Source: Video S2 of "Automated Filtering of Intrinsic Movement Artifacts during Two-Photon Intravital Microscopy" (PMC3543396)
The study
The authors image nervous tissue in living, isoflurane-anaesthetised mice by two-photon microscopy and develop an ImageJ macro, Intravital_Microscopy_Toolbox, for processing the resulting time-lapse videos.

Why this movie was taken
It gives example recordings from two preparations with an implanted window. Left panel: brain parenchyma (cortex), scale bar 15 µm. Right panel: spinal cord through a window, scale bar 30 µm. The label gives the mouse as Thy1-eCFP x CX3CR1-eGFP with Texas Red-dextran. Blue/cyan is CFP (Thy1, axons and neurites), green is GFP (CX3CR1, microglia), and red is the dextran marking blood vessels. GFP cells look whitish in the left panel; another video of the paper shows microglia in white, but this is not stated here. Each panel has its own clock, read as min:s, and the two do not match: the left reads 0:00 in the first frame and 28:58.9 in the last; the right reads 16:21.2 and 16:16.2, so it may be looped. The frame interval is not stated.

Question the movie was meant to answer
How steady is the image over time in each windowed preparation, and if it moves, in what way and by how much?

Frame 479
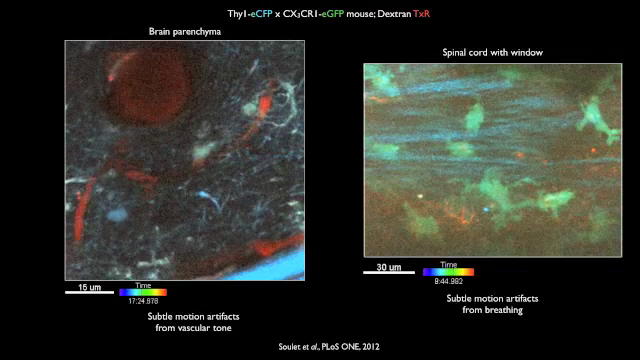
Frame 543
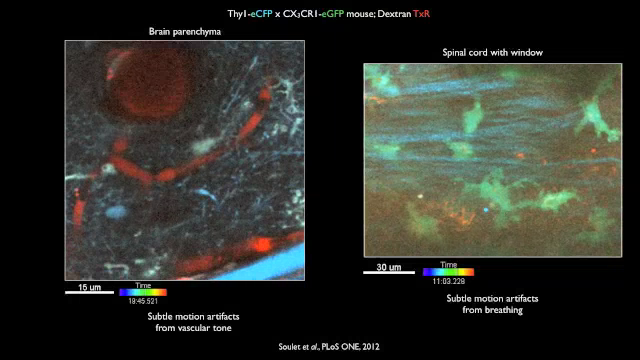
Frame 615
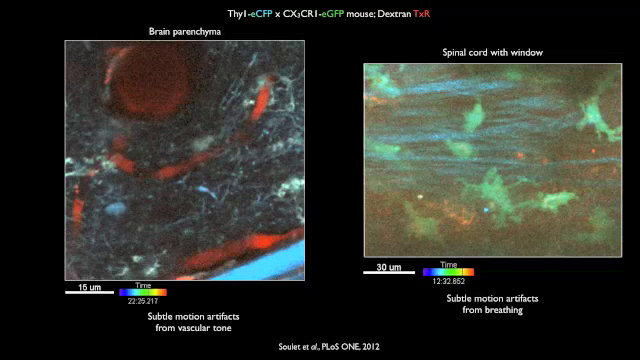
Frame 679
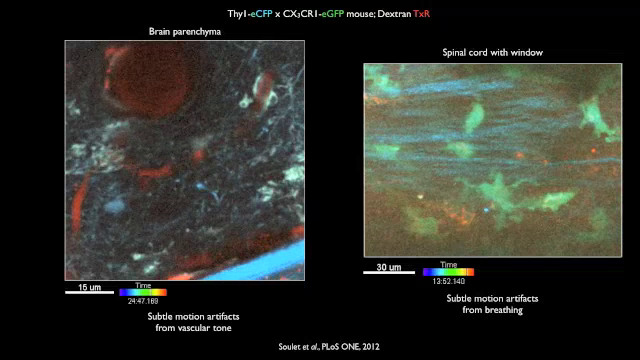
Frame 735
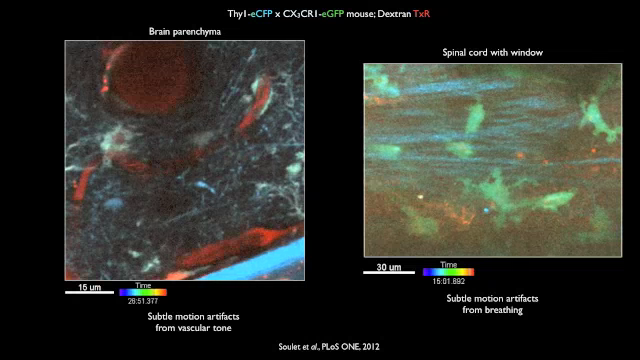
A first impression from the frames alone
A new Texas Red-dextran punctum appears near the tract after about 9:45 and stays. A second, smaller dextran spot is visible next to the older fixed one by about 10:11 (frame 502). It recurs at the same place in later sampled frames and in the 16:21 opening frame, which belongs to the end of the recording. I cannot make it out in sampled frames before about 9:45. My notes treated the puncta as a fixed set, so this was missed. The older punctum and the other landmarks keep their place and brightness, so a whole-field depth change fits less well. Inference: an unlabelled cell may have taken up or carried in dextran, dextran may have lodged or leaked locally, or slow depth creep may have exposed a deeper spot.

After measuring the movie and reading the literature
A red spot slowly brightens beside an axon
In one 16-minute recording of a living mouse spinal cord, one small red spot brightens over about six minutes beside a nerve fibre and then stays, but a single focal plane cannot say whether tracer collected there or tissue crept into focus.

The cause cannot be settled: this is one spot in one recording at one focal plane, and the test that would decide, a z-stack before and after, does not exist.

The recording watches dorsal spinal-cord axons, GFP cells and injected Texas Red-dextran for 16 minutes. The reader reported a second red punctum after about 9:45.

The spot is there. It sits on a thin CFP fibre at the tract edge, about 15 micrometres from the older punctum, and has the largest gain in red local contrast in the field. Video S9, a separate rendering of the same recording, shows it in both panels, which rules out a fault of one file but adds no animal.

The timing needs correcting. Red contrast stays low for nearly six minutes, climbs for about six more, then holds; a ramp with a plateau fits better than a step, a line or a passing-focus curve, though scans are not independent. Position and width barely change and nothing travels in, so arrival of a labelled cell is unlikely. The site was not blank: a dim red arm from the older punctum already ended there.

Two readings are about equal. In one, red material collects locally. In its favour, two of three sharp beads stay nearly constant, and the red one is unsaturated and no wider than the spot. If the beads move with the tissue and have similar depth, which is assumed, uniform drift large enough to reveal the spot should have dimmed them.

In the other, tissue creeps locally in depth. The third bead fades. The spot's own fibre sharpens in four of four segments to the right, with mixed changes to the left, and among six other tract bands three gain and three lose. The older punctum gains about a quarter, and the field drifts sideways throughout. Three other sites, at GFP cells or the shifting white bead, gain red over roughly the same minutes. Cell movement may explain them, but the spot's timing is not clearly unique. It also gains green and blue, so the dye is unproven.

The passages and figures read in the source paper do not mention the spot; the paper cites this panel for residual depth movement, the main rival. Injected albumin forming puncta at brain vessels over 30-120 minutes is already reported (PMC6877292). What might be new is the minute-scale growth of one axon-side spot. The other window recording, S10, refocuses and cannot serve as a control.

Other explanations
1. Local or non-rigid depth creep revealing an existing spot, about 45%. For: 4 of 4 segments of the fibre to the right gain blue contrast (e.g. 10.6 to 20, 37 to 46); left of the spot one piece gains (6 to 11.5) and one loses (36 to 29); of six other tract bands three gain and three lose; older punctum +27% or so; steady xy drift of about 1.5 px; the paper states residual z movement with this chamber. Three other red sites rise over roughly the same minutes: S9 (54,235) 15 to 26-30, (137,59) 24 to 33-38, (149,197) -20 to about -2. They lie at GFP cells or at the shifting white bead, so cell movement or shifts may explain them, but they weaken any claim that the spot is unique in timing. Different onsets do not exclude creep, as objects at different depths focus at different times. Against: two stable beads, and a plateau while xy drift continues.
2. Photoproduct or autofluorescence from repeated 950 nm scanning, about 7%. For: green and blue rise too. Against: confined to one site.
3. Arrival of a dextran-laden cell or particle, about 3%. Against: no track, no step.
4. Codec, display or splice artefact, under 1%: two renderings agree over hundreds of scans.

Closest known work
Nearest: PMC6877292 (opened by passages). Two-photon imaging of mouse brain after intravenous albumin-Alexa 488 shows discrete puncta at vessel walls, detected from 30 min and followed to 120 min, with single puncta in other cell types. Same: an injected plasma tracer forms puncta in vivo. Different: albumin, brain, vessel wall, z-stacks. Left as possibly new: minute-scale growth of one red spot beside a cord axon, n=1.
PMC11014502 (opened by passages): cord plasma-label leakage linked to microglia invading vessels after clotting; leak into parenchyma, not a punctum.
PMC5387098 (opened by passages): cervical-cord window with 70 kDa Texas Red-dextran; warns of leakage in inflamed cord; no punctum.
PMC10931628 (opened): no passages matched uptake, macrophage or puncta.
Other hits were read as titles and abstract openings only; none followed one growing dextran punctum on a cord axon.

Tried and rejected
Disfavoured by test: step arrival, linear ramp, incoming track, red-bead saturation, single-file codec artefact. Rigid field-wide drift is disfavoured by two of three beads only, under the assumptions stated. Local patch correlation early to late (0.97-0.98) was no lower than the tract's (0.94-0.96), but broad structure dominates it, so it does not settle depth. In the regression for a 6-12 min ramp the spot scored +31.5 (t 22, nominal, autocorrelated) against a ring SD of 3.0, but other red sites reach 19.9 within the ring and 55 at the image edge, so it is not the only site with such a component. S10 could not serve as a control. No z-stack, dye spectrum or cell stain exists to test cause.

